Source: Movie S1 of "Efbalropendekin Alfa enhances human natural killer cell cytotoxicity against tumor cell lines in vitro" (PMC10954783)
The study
The authors treat human blood NK cells overnight with XmAb24306, an engineered IL-15/IL-15 receptor alpha-Fc fusion, and test in vitro how the NK cells act on tumour cell lines and 3D tumour spheroids.

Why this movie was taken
It is the spheroid-alone condition, filmed for comparison with spheroids given untreated or XmAb24306-treated NK cells (green, CFSE) in the companion movies. HCT116 human colorectal cancer cells were labelled with CellTrace Far Red (magenta), a dye that marks the tumour cells, and 5,000 cells were plated per well to form a spheroid; in the companion wells NK cells were added on day 3. Single panel: spinning disk confocal, 10x objective, z-stacks (10 µm steps, 140 µm total) projected into one image, every 4 h for about 120 h, at 37°C. No scale bar or clock is visible.

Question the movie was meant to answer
What happens to the spheroid's area, border and magenta signal over several days when no NK cells are added?

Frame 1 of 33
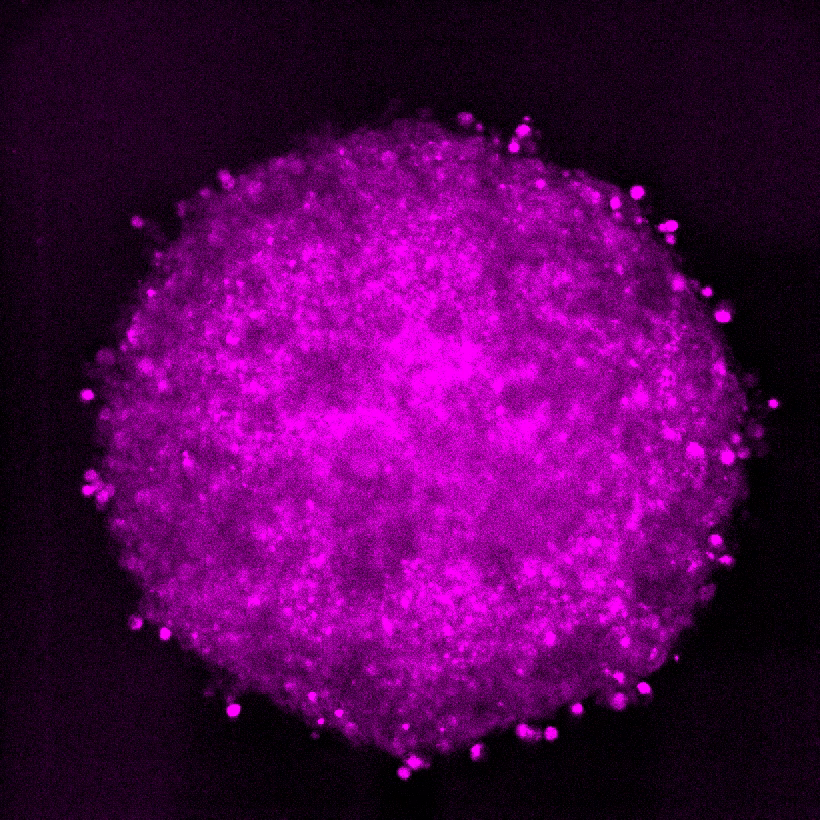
HCT116 colorectal cancer cells have assembled into a single spheroid, a small avascular tumour model held together largely, as known from other work, by E-cadherin junctions and secreted matrix. In such spheroids, outer cells receive the most oxygen and nutrients and divide fastest, while inner cells tend to slow down or die as the mass thickens. CellTrace Far Red binds covalently to proteins inside cells, so each division splits the dye between daughters; falling signal can therefore mean growth as well as death, and area and border must be read alongside it. With no NK cells in the well, the movie probes what the tumour cells do on their own, the baseline for judging killing.

At the start the spheroid is intact: its cells form one continuous, roughly round mass with a well-defined border and no obvious gaps. Individual cells carry uneven amounts of dye, giving a granular texture with brighter patches near the middle, where the projection may also sum more tissue. Compact, strongly labelled round bodies dot the rim, some slightly detached. They are probably loosely attached or shed cells that have divided little, or dying cells; the dye does not report viability, so this frame cannot separate these possibilities.

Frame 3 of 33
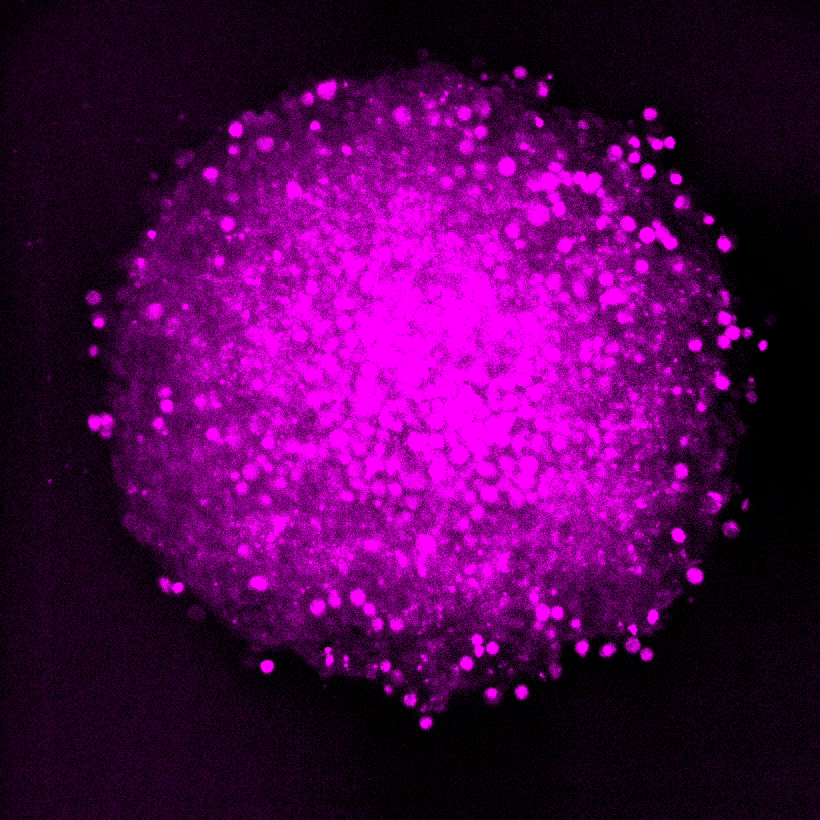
The spheroid stays whole over these roughly 8 h, with little change in area and a continuous border, so the tumour cells still hold together and neither outgrowth nor collapse is evident. What changes is the population in view: a dense field of rounded, strongly labelled cells appears over the centre within the first 4 h, then looks more merged and less crisp, while the periphery is dimmer between scattered bright cells.

Cells cannot make new CellTrace, so this jump is not dye gain. HCT116 cells, known to divide roughly once a day, also could not dilute the dye this much in 4 h. The individually resolved cells probably lie on or near the spheroid face toward the objective, loosely attached like those at the rim; they may have rounded up or been extruded there, or a shift in the imaged depth may simply have exposed them. Their round shape alone does not show death.

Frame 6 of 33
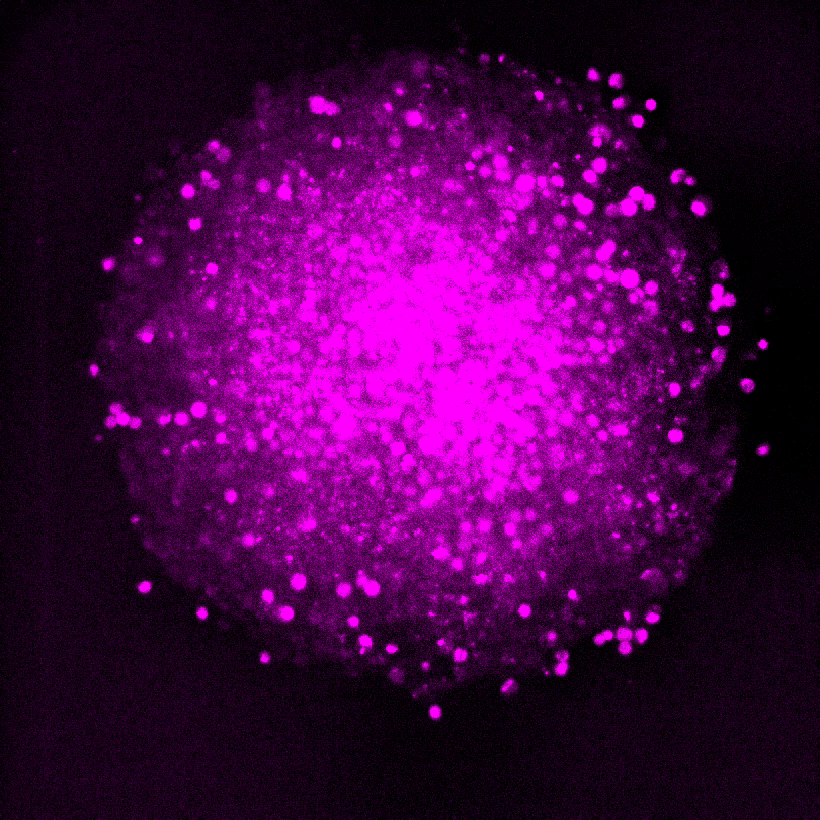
The HCT116 spheroid holds its size and cohesion over these roughly 12 h, with a continuous border and almost unchanged area, so any cell gain is not yet producing measurable outward spread. Growth in depth would be hidden by the projection.

The outer tissue loses somewhat more than a third of its CellTrace signal while the centre stays bright, steepening the contrast between them. Division of better-nourished outer cells would dilute the dye this way: HCT116 doubling times of 19 h in monolayer and about 22 h in modelled spheroids [PMC6218095] make 12 h a little over half a cycle. Bleaching, or some dye loss from dying cells, could contribute, and the near-saturated centre could conceal its own decline.

The strongly labelled round cells change position between 4 h samples. Part of this is the mass itself drifting and turning by about 4 degrees, and part is real shifting of weakly anchored surface cells relative to it. A few sit just outside the border, while the tissue beneath stays intact. Active crawling cannot be excluded. With no NK cells present, this loosening is the tumour's own background turnover and should not be counted as killing.

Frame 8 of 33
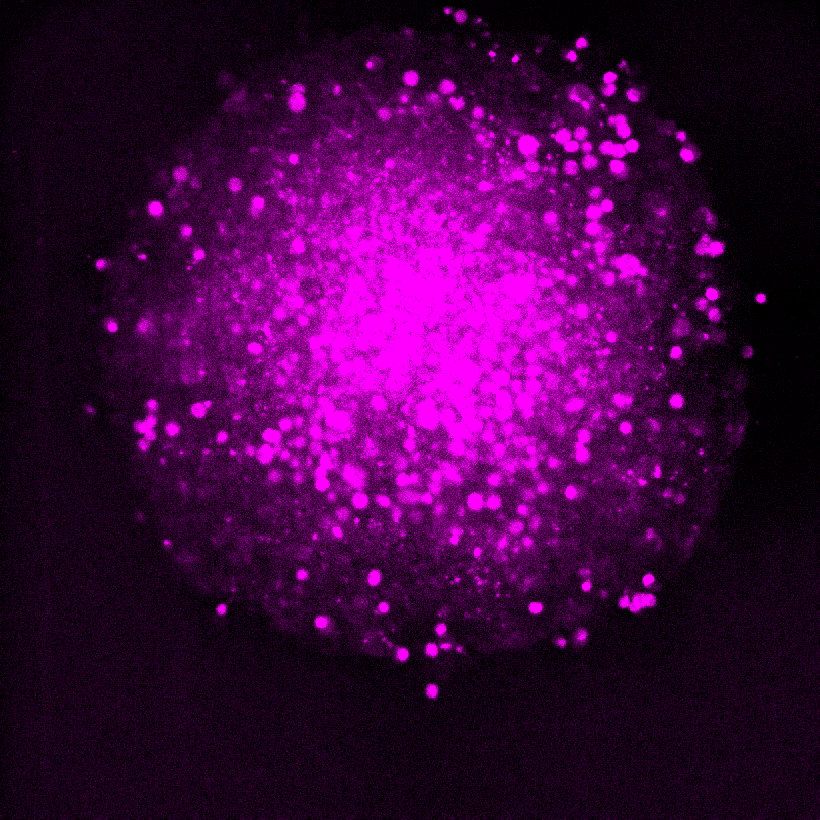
The HCT116 spheroid turns in the well as one cohesive body. Over the first 4 h, rim cells on opposite sides move in opposite directions, which is rotation by about 5 degrees. Over the next 4 h, border and cells mostly shift together in one direction, which a small stage offset could also explain. The turn is probably passive, from medium movement or uneven settling, though traction by rim cells on the well cannot be excluded.

Most bright round cells, including several just outside the border, travel with the mass and keep roughly their places, so they are still tethered to it, perhaps by matrix or residual adhesion. At least one detached cell does drop from view, lost or out of the imaged depth.

Area stays nearly constant and the border closed. Outer tissue dims slightly further around the bright core, compatible with continued dye dilution by division.

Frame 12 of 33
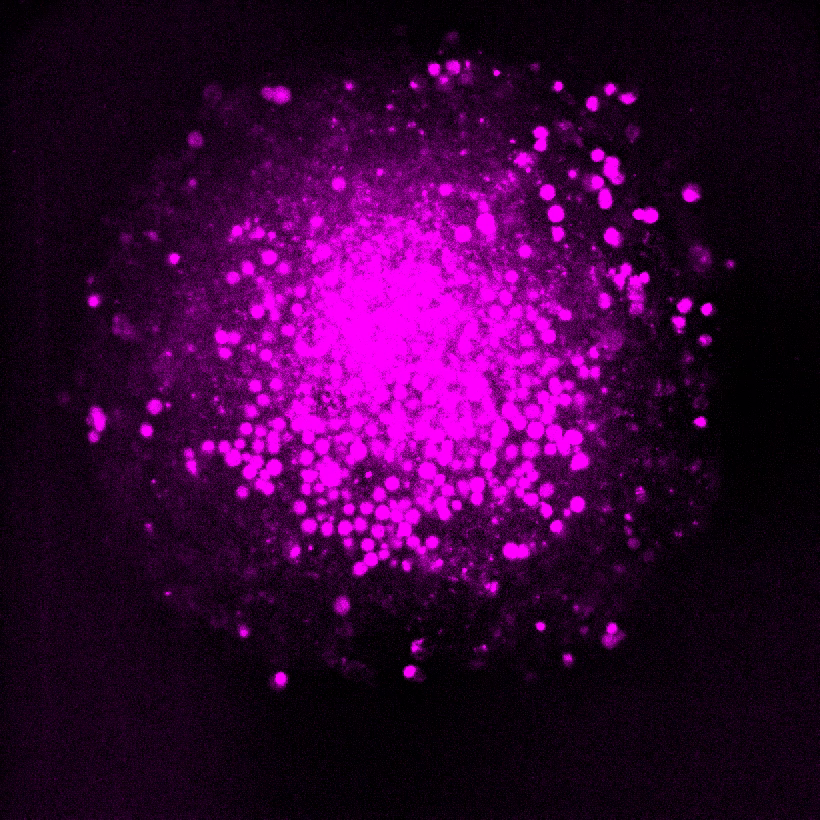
The HCT116 spheroid remains one cohesive mass over these 16 h, with little net change in area, while its outer tissue loses more CellTrace signal around a core that stays near saturation. Dye dilution by dividing outer cells is still a good explanation, and 16 h is long enough for many to divide; bleaching or dying cells could add to it. The fainter border is therefore not proof that tissue has been lost. The mass also rocks: a slight turn of about 3 degrees in the earlier sense is followed by about 5 degrees back.

Crisply resolved, strongly labelled round cells reappear around the core within the first 4 h, then persist as a dense crescent. This repeats the early jump and favours a change in imaged depth exposing surface cells over sudden rounding, although later accumulation of extruded cells remains possible. Their strong label suggests few divisions.

Some rim clusters contain small, fragment-like bodies, possibly remnants of dying cells. With no NK cells added, any such death would belong to the tumour's own turnover.

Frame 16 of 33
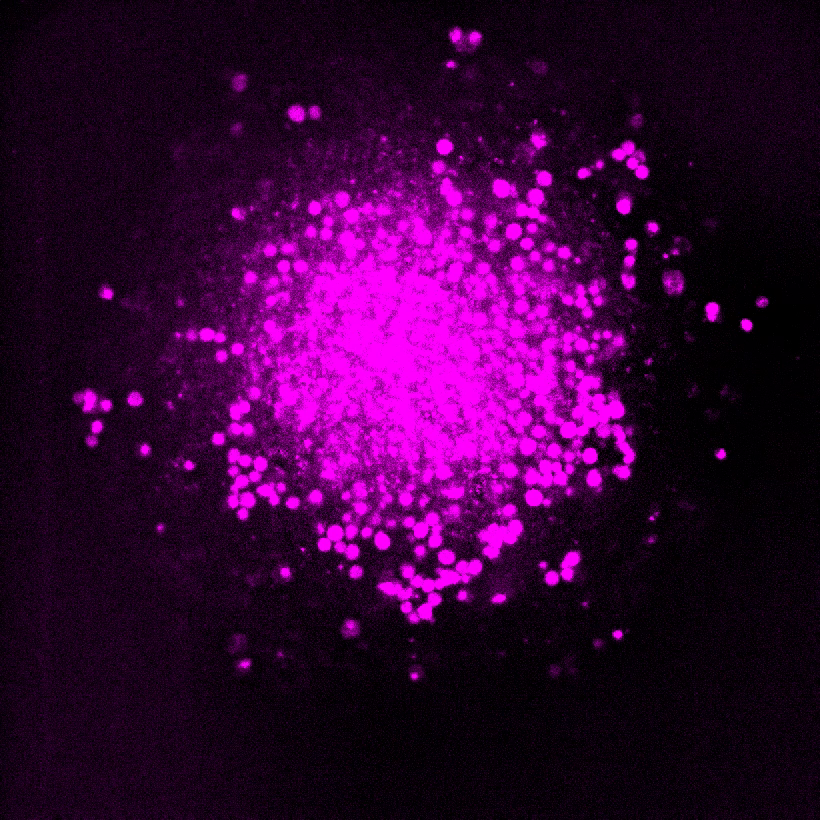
The HCT116 spheroid is redistributing strongly labelled cells over its surface while its outer tissue fades further. The crescent of round cells now nearly surrounds the core. On its lower flank the leading edge moves outward relative to the mass at most 4 h steps, and small groups go with it, leaving gaps between clusters. Elsewhere the bright zone does not widen. This one-sided change weakens a depth shift alone; poorly dividing, weakly attached cells are probably sliding over the mass, or the mass, which drifts the opposite way, is slipping past them. Slow focus drift or settling could contribute. It is not growth of the whole spheroid.

Beyond this ring, CellTrace in the tissue falls close to background, as continued division would produce, while scattered rim cells stay bright. Death or bleaching could also lower it, so the faint outline no longer shows whether the border is continuous. Outlying cells stay near their former radius, with no inward collapse. They also show the mass rocking: about 8 degrees one way in the first 8 h, then about 9 degrees back, so this interval adds almost no net turn.

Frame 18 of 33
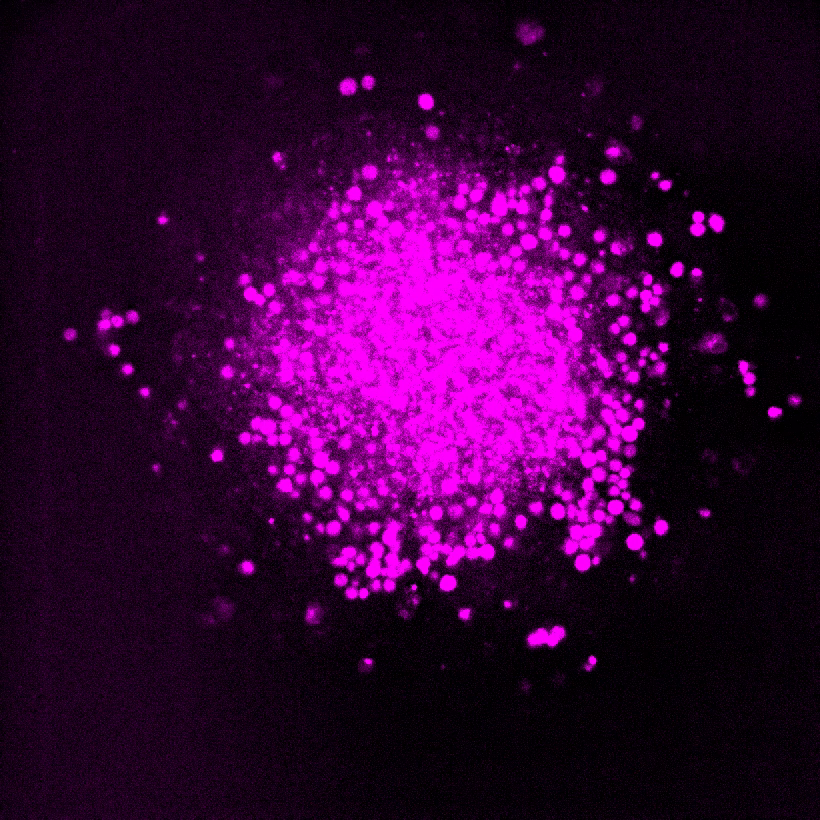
The HCT116 spheroid keeps turning as a loosely coupled body. Outlying cells around the rim circulate in the same direction through both 4 h steps, roughly 11 to 12 degrees in total with a small sideways drift. This continues the sense of the previous 8 h, making about 20 degrees over 16 h. A single brief disturbance of the medium is therefore less likely for this swing. Uneven settling, slow convection or traction by attached rim cells remains plausible.

Strongly labelled round cells now form a fuller belt around the core and spread further on one flank, while on the opposite lower side the belt's outer edge does not advance. Some clusters change shape or spacing, as weakly attached, poorly dividing cells would. The bright core looks broader and grainier, probably because round cells overlap there, though changing depth could contribute.

Outer tissue is nearly invisible as CellTrace fades, so true area is uncertain. Outliers remain near their former radius, giving no sign of collapse without NK cells.

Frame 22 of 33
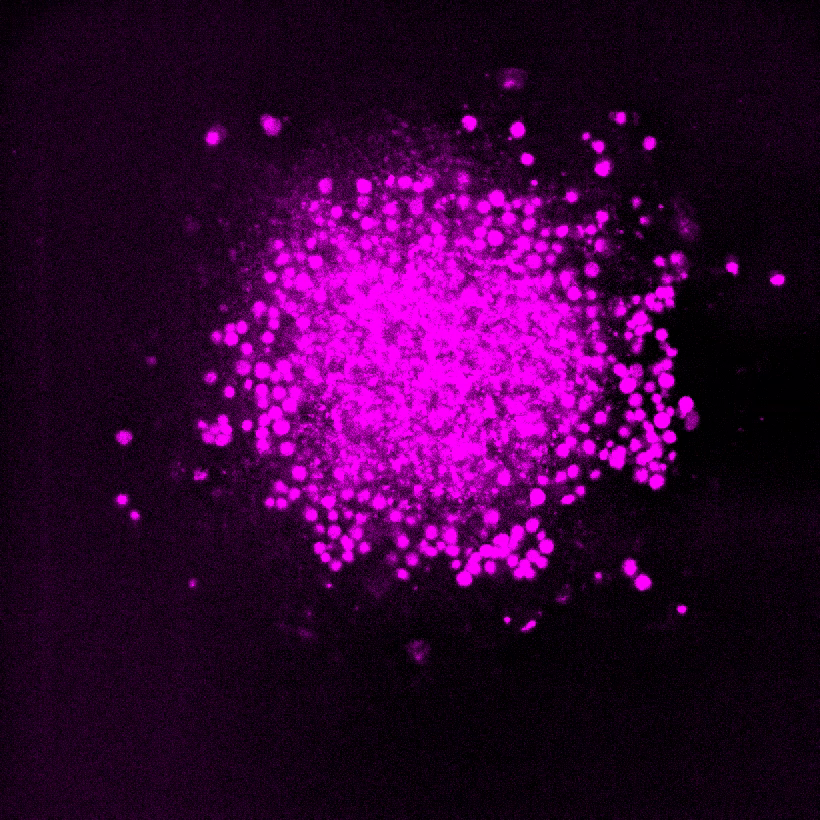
The HCT116 spheroid reverses its turn. Outliers and rim clusters that had been circulating one way now travel back together by roughly 20 to 25 degrees in 16 h. The steps are uneven, from about 1 to 11 degrees per 4 h. A large swing followed by its reversal argues against a constant rotational drive and favours passive rocking from settling or medium flow, although traction by rim cells that changes direction remains possible.

Round, strongly labelled cells fill in more of the belt, especially on the flank where it had been sparse. Clusters keep their identity while turning but loosen and regroup: the lower belt opens gaps midway, then closes up again. This suggests weak attachment, with cells held together without rigid anchoring.

The core loses some of its continuous saturation and becomes grainier, the first clear hint of decline there; dye dilution, death, bleaching or a depth change could each cause it. A pair of cells standing off the upper rim drops from view, so some outliers probably detached or left the imaged depth, while one new cell appears outside the upper left rim. Most survivors stay near their former radius, with no sign of collapse without NK cells.

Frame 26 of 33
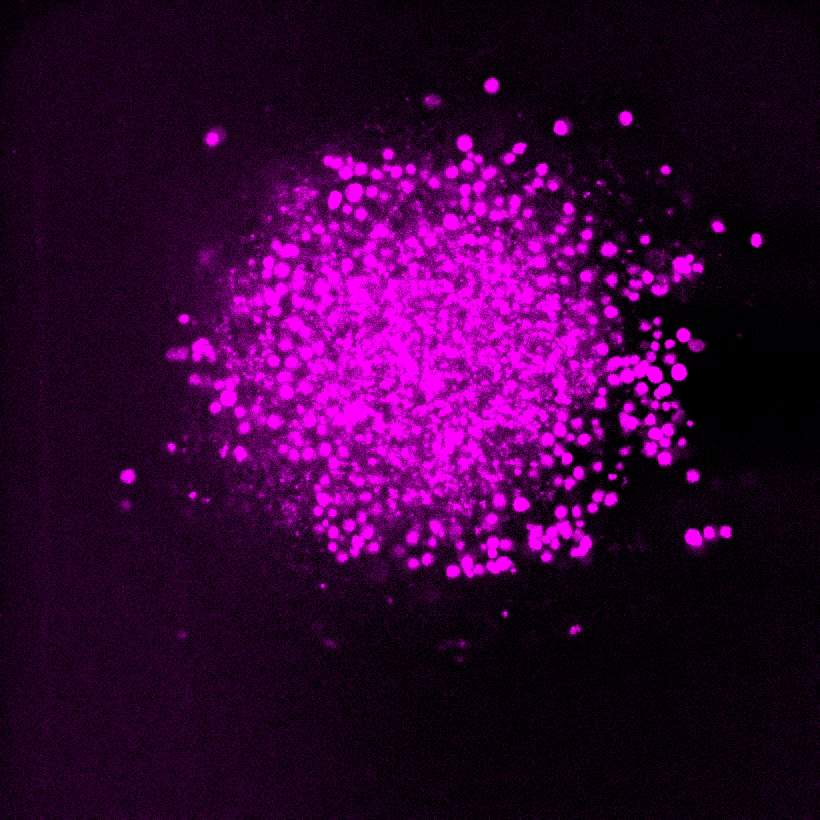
The HCT116 spheroid keeps turning in the same direction, but more slowly and in fits: the mass turns about 7 degrees in 16 h, most of it in a single 4 h step. The strongly labelled cell that had just appeared outside the upper left rim does not move at all while its neighbours circulate. It is probably stuck to the well, and it shows that the spheroid moves relative to its surroundings, so stage drift cannot explain the turn.

Weakly attached, poorly divided cells spread further over the upper and left flanks, reaching toward the radius of the outliers, while the lower edge barely advances. On the right flank, a continuous strip of these cells splits into two groups that rotate with the mass, a sign of weak links between clusters. This broadens the strongly labelled area without proving tissue growth.

The core becomes grainier still, supporting a real decline in its CellTrace, though division, death and bleaching remain unresolved. Without NK cells, there is still no inward collapse.

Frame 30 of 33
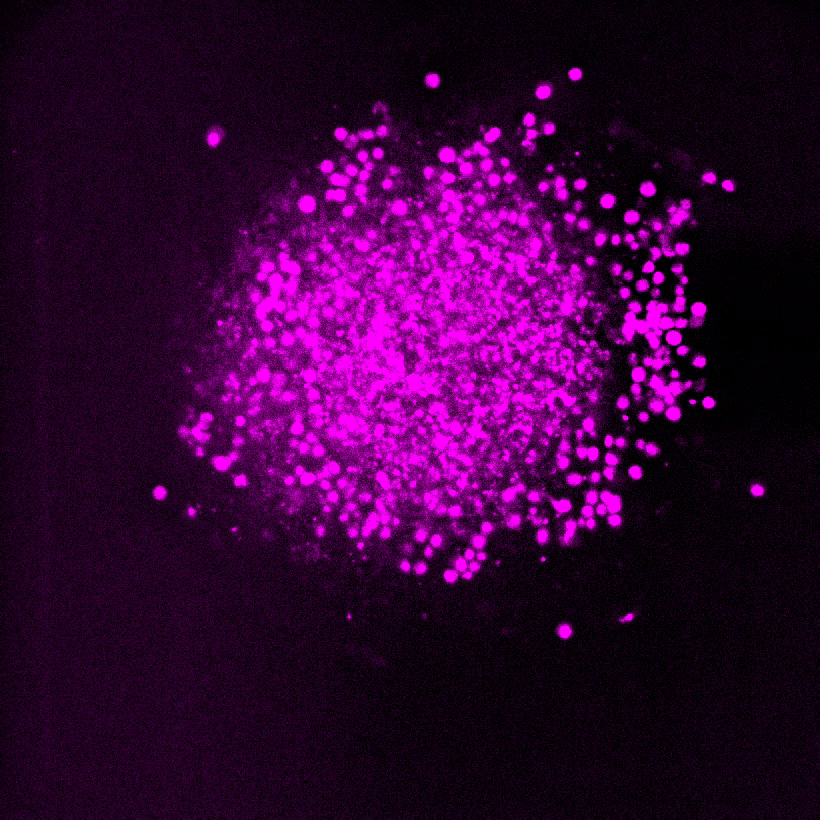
The HCT116 spheroid keeps turning slowly in the same direction, with most outliers advancing about 5 to 12 degrees in 16 h, while one outlying cell again stays fixed, as expected if it is stuck to the well. Its weakly attached round cells behave less like a single coat. On the right flank the two groups I described as split have been bridged again by intervening cells, so that separation was reversible. The rejoined strip now stands off from the core across a dark gap, perhaps over faint tissue whose CellTrace has been diluted. The belt on the left becomes patchier, and a clump on the upper flank reaches outward.

The core grows grainier and less saturated, extending its decline. Growth and inner death both remain possible. A strongly labelled cell newly appears beyond the lower edge, probably shed or brought into the imaged depth. Without NK cells the peripheral cells remain widely spread, with no general inward collapse, though the faint tissue edge stays unmeasurable.

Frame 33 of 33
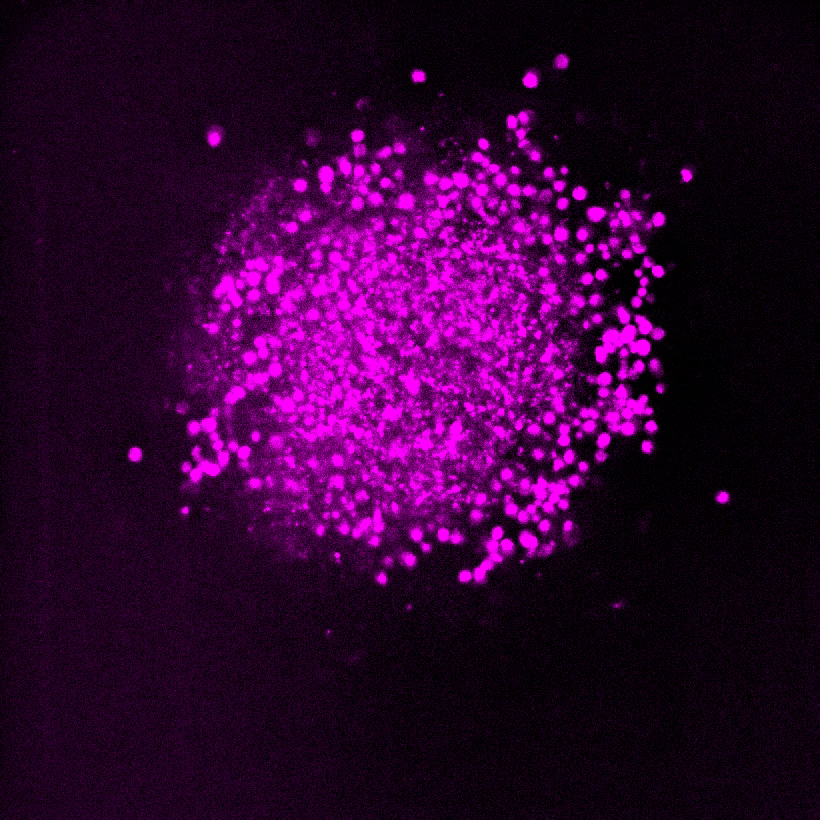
The HCT116 spheroid slides bodily across the well, mostly in the first 4 h, while one stuck outlying cell stays put, so the displacement is real. The one-way turn stalls: the mass as a whole turns by no more than about 2 degrees per 4 h step. In the last 4 h two loosely held outliers on opposite flanks swing back by roughly 5 to 10 degrees, but the upper outliers and the belt hardly turn with them. These two cells are therefore moving partly on their own, as weak tethering would allow. A stall fits passive motion from settling or medium flow at least as well as a sustained rotational drive.

The weakly attached cells on the right flank move toward the core and narrow the dark gap, so their standoff was partly reversible and need not reflect killing. The left belt rearranges into a curved chain. The cell I noted newly beyond the lower edge is gone within 4 h, so it was probably loose.

The core resolves further into grains as CellTrace falls, leaving division, death and bleaching unresolved. After about 128 h without NK cells, the tumour mass has loosened and faded but not collapsed. Its true area stays uncertain because the diluted edge is barely visible.

